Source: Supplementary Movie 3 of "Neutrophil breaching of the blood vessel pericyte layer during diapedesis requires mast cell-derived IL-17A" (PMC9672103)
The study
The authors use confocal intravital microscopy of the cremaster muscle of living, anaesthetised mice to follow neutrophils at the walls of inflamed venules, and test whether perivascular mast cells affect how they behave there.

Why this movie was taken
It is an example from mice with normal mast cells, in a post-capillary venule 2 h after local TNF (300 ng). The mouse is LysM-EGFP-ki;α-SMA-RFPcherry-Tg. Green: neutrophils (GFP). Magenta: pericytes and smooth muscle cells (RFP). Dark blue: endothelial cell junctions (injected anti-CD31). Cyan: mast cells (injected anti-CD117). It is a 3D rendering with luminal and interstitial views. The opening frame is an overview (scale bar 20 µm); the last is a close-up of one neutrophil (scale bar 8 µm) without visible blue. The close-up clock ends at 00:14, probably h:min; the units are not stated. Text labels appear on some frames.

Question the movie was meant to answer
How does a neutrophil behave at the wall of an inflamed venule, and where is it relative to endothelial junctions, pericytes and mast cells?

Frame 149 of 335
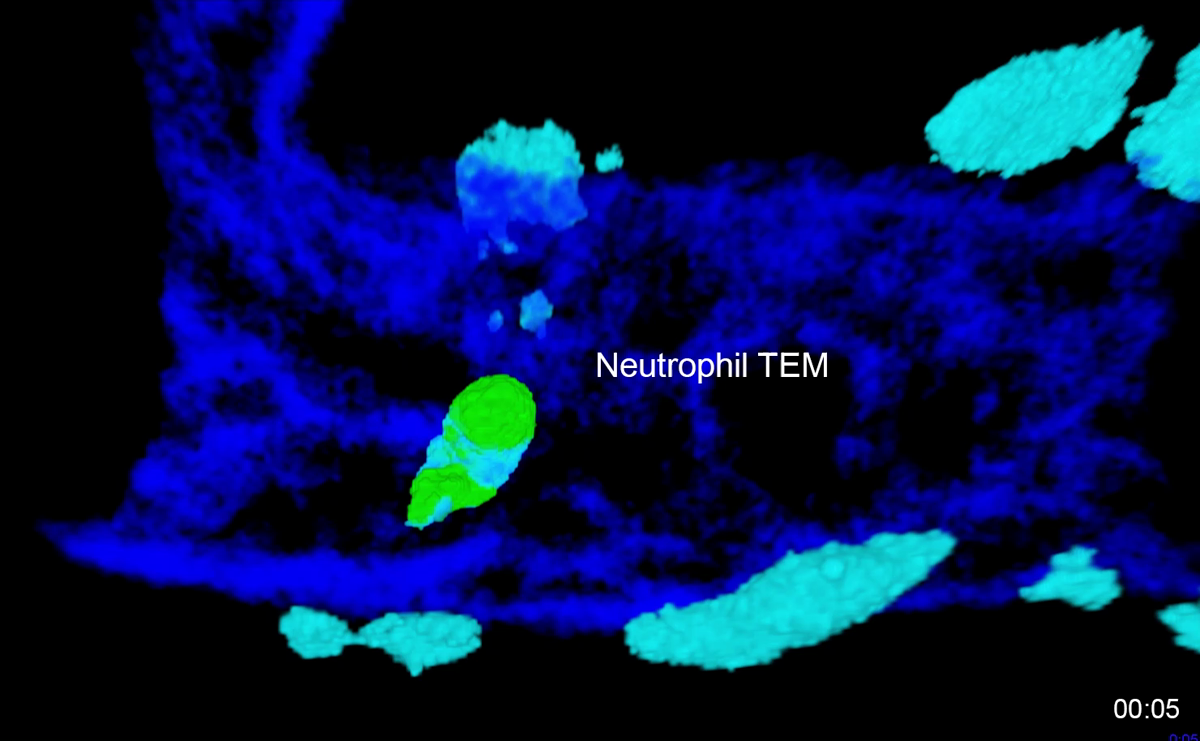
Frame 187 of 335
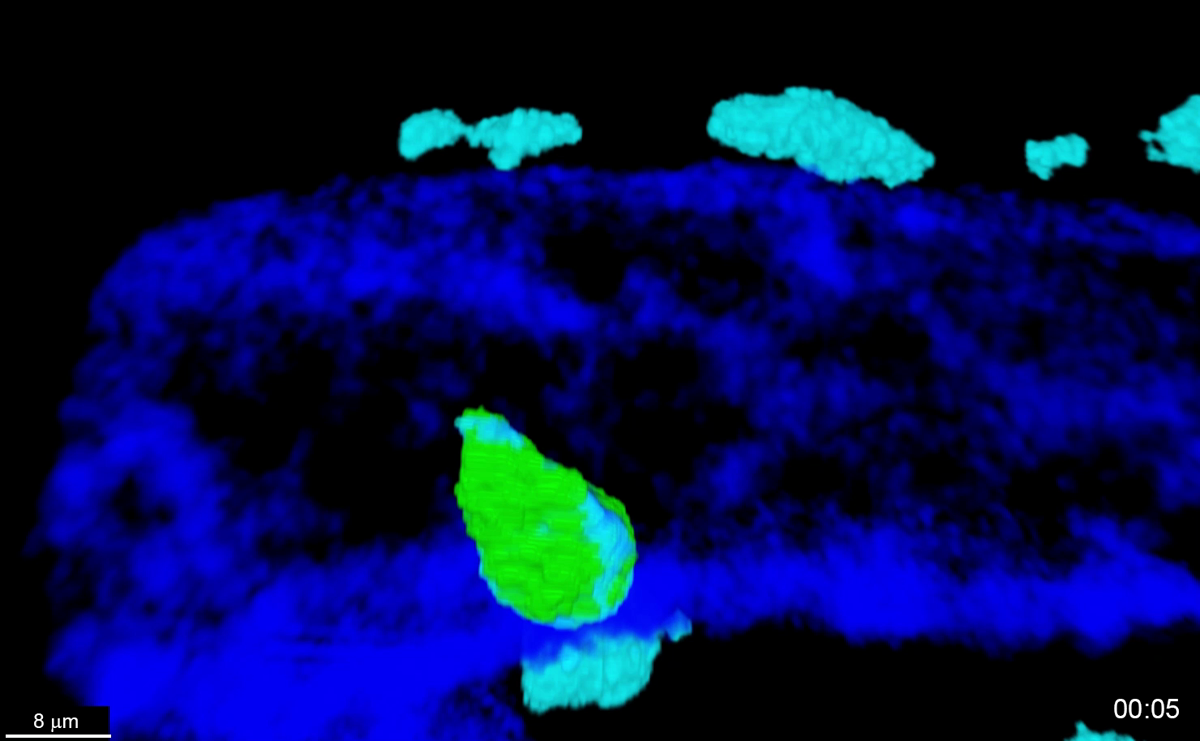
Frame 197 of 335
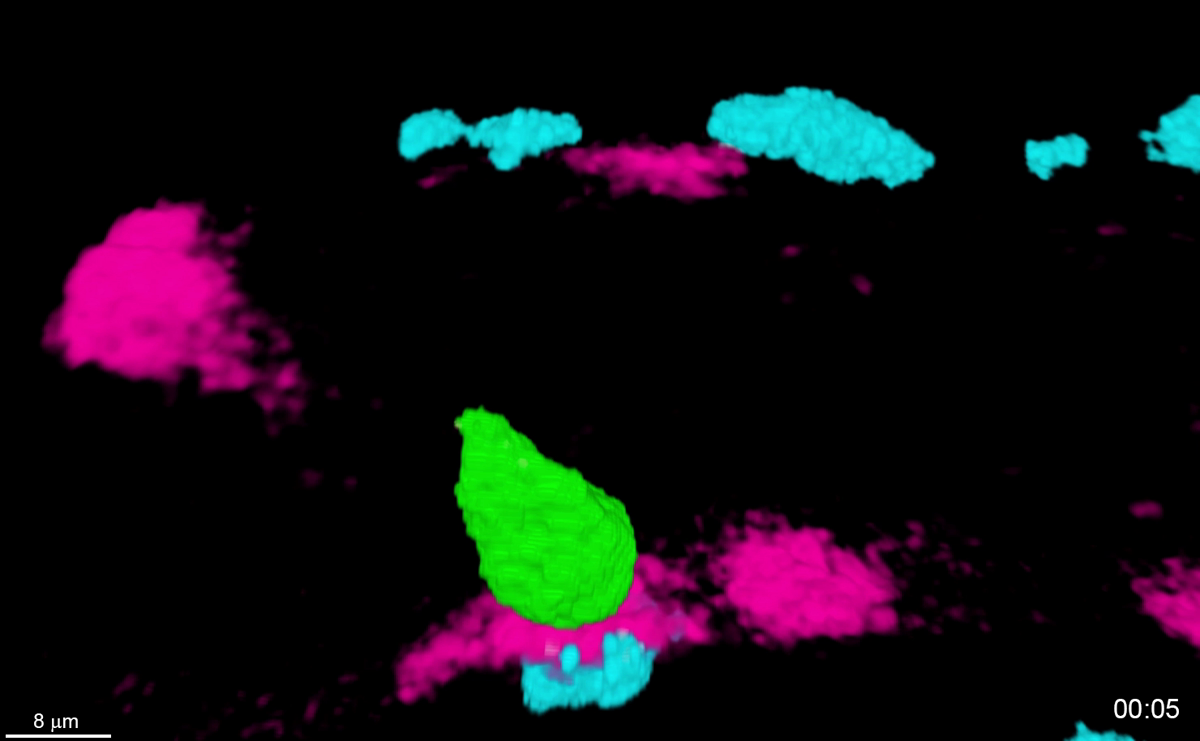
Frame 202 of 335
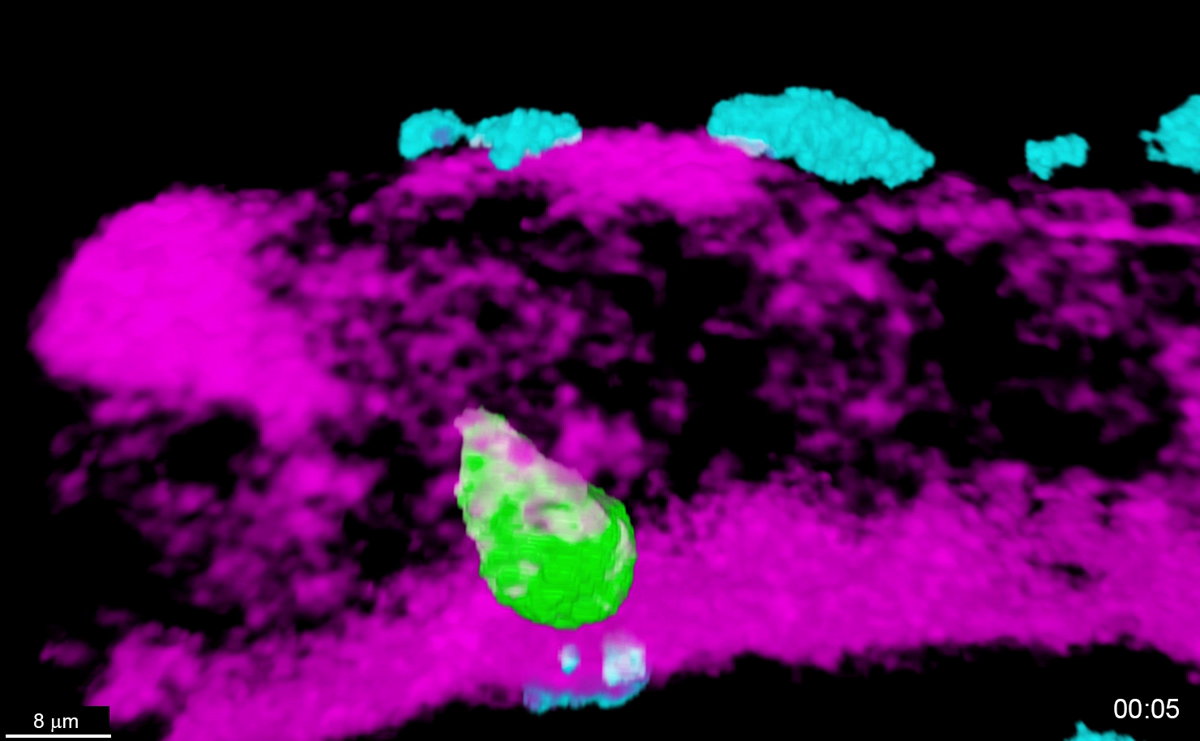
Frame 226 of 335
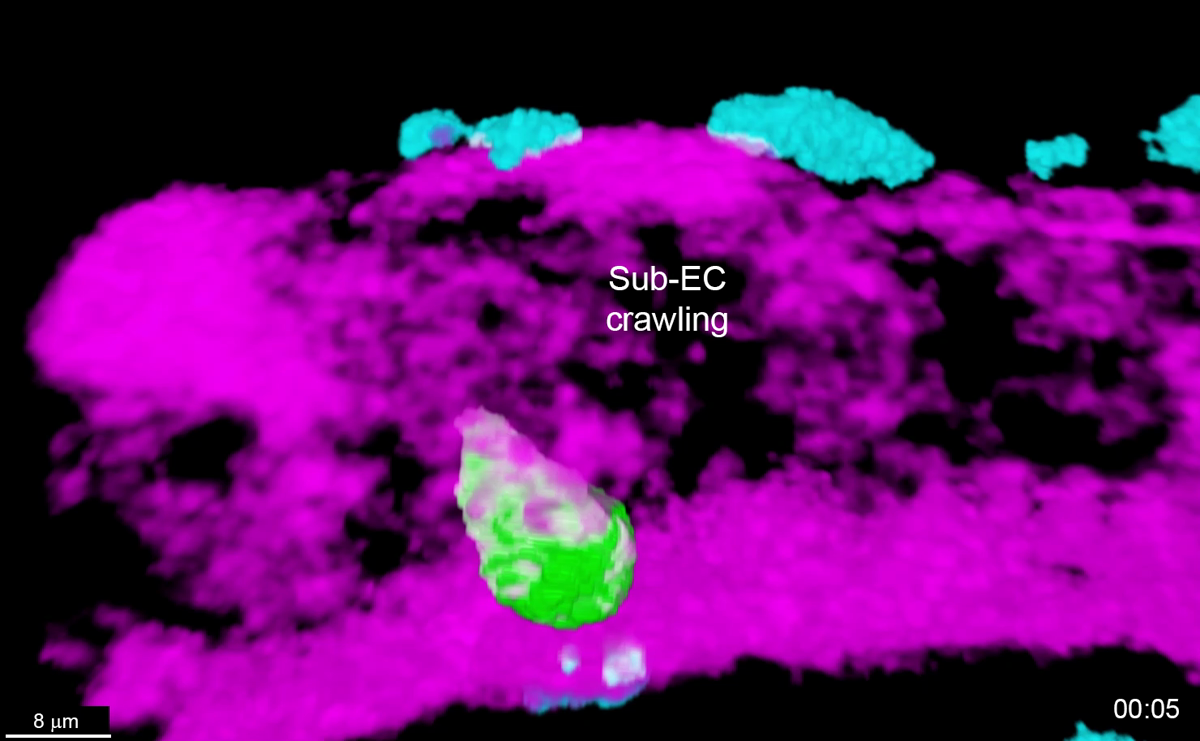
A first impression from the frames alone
From first process to exit, the neutrophil closes on one mast cell, meets it and emerges beside it. Seen: the first process points toward the side holding the circled mast cell (137-149). Later shapes bring the cell nearer, with apparent contact at 286, a small withdrawal at 296 and a bulge overlapping the mast cell at 308. Inference: a steep local cue, soluble or bound to pericytes or matrix, could hold direction through several lobe reversals. Limits: one chosen cell, possibly circled because of this encounter, and distances are projected on a curved wall.

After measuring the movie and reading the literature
Neutrophil crawls to a mast cell and exits
In this one chosen example a white blood cell under the vessel lining closes an apparent gap of about 19 µm to a mast cell in roughly ten minutes and leaves the vessel wall beside it, which is the paper's own headline result and the very cell shown in its Figure 1g.

Neutrophils leaving an inflamed venule cross the endothelium, crawl between it and the pericytes, then slip out through the pericyte sheath. The first reader saw one such cell close on a circled mast cell, touch it, draw back and emerge beside it. What the movie cannot test comes first: it holds one chosen neutrophil, in projection, with no cue imaged, so cause and true contact stay open.

The sequence is there. In the close-up the projected gap falls from 18.6 µm to zero over nine clock minutes, shrinking in 7 of 9 intervals, with one reversal (0 to 2.6 µm) before the final bulge. Drift correction leaves 26.5 µm net movement and straightness 0.68, more than random turning usually gives (P=0.02, uncorrected for selection). The early process points to the circled mast cell's side (15 degrees).

Steady homing is too strong. Eight of nine steps bring the cell onward, but only three head within 45 degrees of the mast cell, and together they line up better with a mast-cell-free point on the edge (mean cosine 0.72 against about 0.5). While crossing the endothelium the neutrophil is nearer a different mast cell on the opposite wall (15 against 27 µm), and it crawls away from that one, which Figure 1g shows unlabelled. In projection 41-81% of the nearby upper edge is within 10 µm of some mast cell, so a chance exit would often look close. The circle was drawn before the approach.

Controls, one cell each, cut both ways. In mast-cell-deficient Movie 7 a neutrophil also moves about 12 µm to the upper edge, then lingers. In Movie 9, with IL-17A blocked, a cell starting beneath mast cells does not leave. Movie 2 marks 8 of 13 exits within 20 µm of a mast cell, Movie 1 marks 3 of 11 endothelial crossings that close.

The source paper already says this. Its abstract reports directed crawling towards mast cells, this neutrophil is Figure 1g, and the movie description calls it directed towards a mast cell. Figures 2 and 3 show disturbed crawling without mast cells or IL-17A; Figures 5 and 6 show a pericyte ICAM-1 and CXCL1 gradient needing mast-cell IL-17A, shallow at roughly 15-28%; Figure 7 draws the model. A reviewer raised the same objection about zoomed single cells.

Verdict: a real sequence, already published, over-read when taken as steady homing. The only unreported detail, leaving one mast cell's side for another's, rests on one projected track.

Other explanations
(a) Selection plus crowded geometry, 0.35 for this cell. For: the mast cell is circled before any approach (frame 111), the cell was isolated as an isosurface, Fig. 1g displays it as the near-mast-cell case, and in projection 41-81% of the visible upper edge lies <10 µm from a mast cell in the close-up, 45-58% in the overview. Against: net displacement exceeds random turning (P=0.02, uncorrected); the paper's population statistics. (b) Crawling along pericyte processes to a permissive gap, mast cells incidental, 0.25. For: heading fits the edge left of the mast cell; the Movie 7 cell moves about 12 µm up to the edge without mast cells; the paper's >10 µm example (Fig. 1g left) also goes to the upper-left edge. Against: final exit touches the mast cell in projection. Not exclusive of the main reading. (c) Projection or drift artefact producing the approach, 0.05: drift correction leaves 26.5 µm of net movement; projection could still fake the contact itself.

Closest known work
Nearest: PMC9672103 (opened; source): same cell, same claim, with controls and mechanism. Left as new: only step-by-step bearings and the distance to the opposite mast cell for this one cell. PMC6456621 (opened): neutrophils exit repeatedly through shared sites in basement membrane and pericyte sheath ('hotspot II'); not tied to mast cells in the passages read. PMC6303217 (opened): sub-endothelial crawling on pericytes depends on CXCL1 in TNF-stimulated cremaster; no mast-cell position in the passages read. PMC8284598 (opened): mast-cell CXCL1 in aged mice drives reverse migration; a different outcome. PMC3448630 (abstract only): neutrophils leave through pericyte gaps and low-matrix regions.

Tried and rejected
Steady homing on the circled mast cell: rejected as worded; angles scatter from 0 to 121 degrees, only 3 of 9 under 45, and a bare edge point fits better. Drift as the cause: rejected. Random-turn null: disfavoured but uncorrected for selection. Chance closeness to mast cells: high along this edge, though the estimate is 2D and includes mast cells overlying the sheath. The first script failed for a missing module and was rewritten. 3D distances could not be recovered from the rendering.

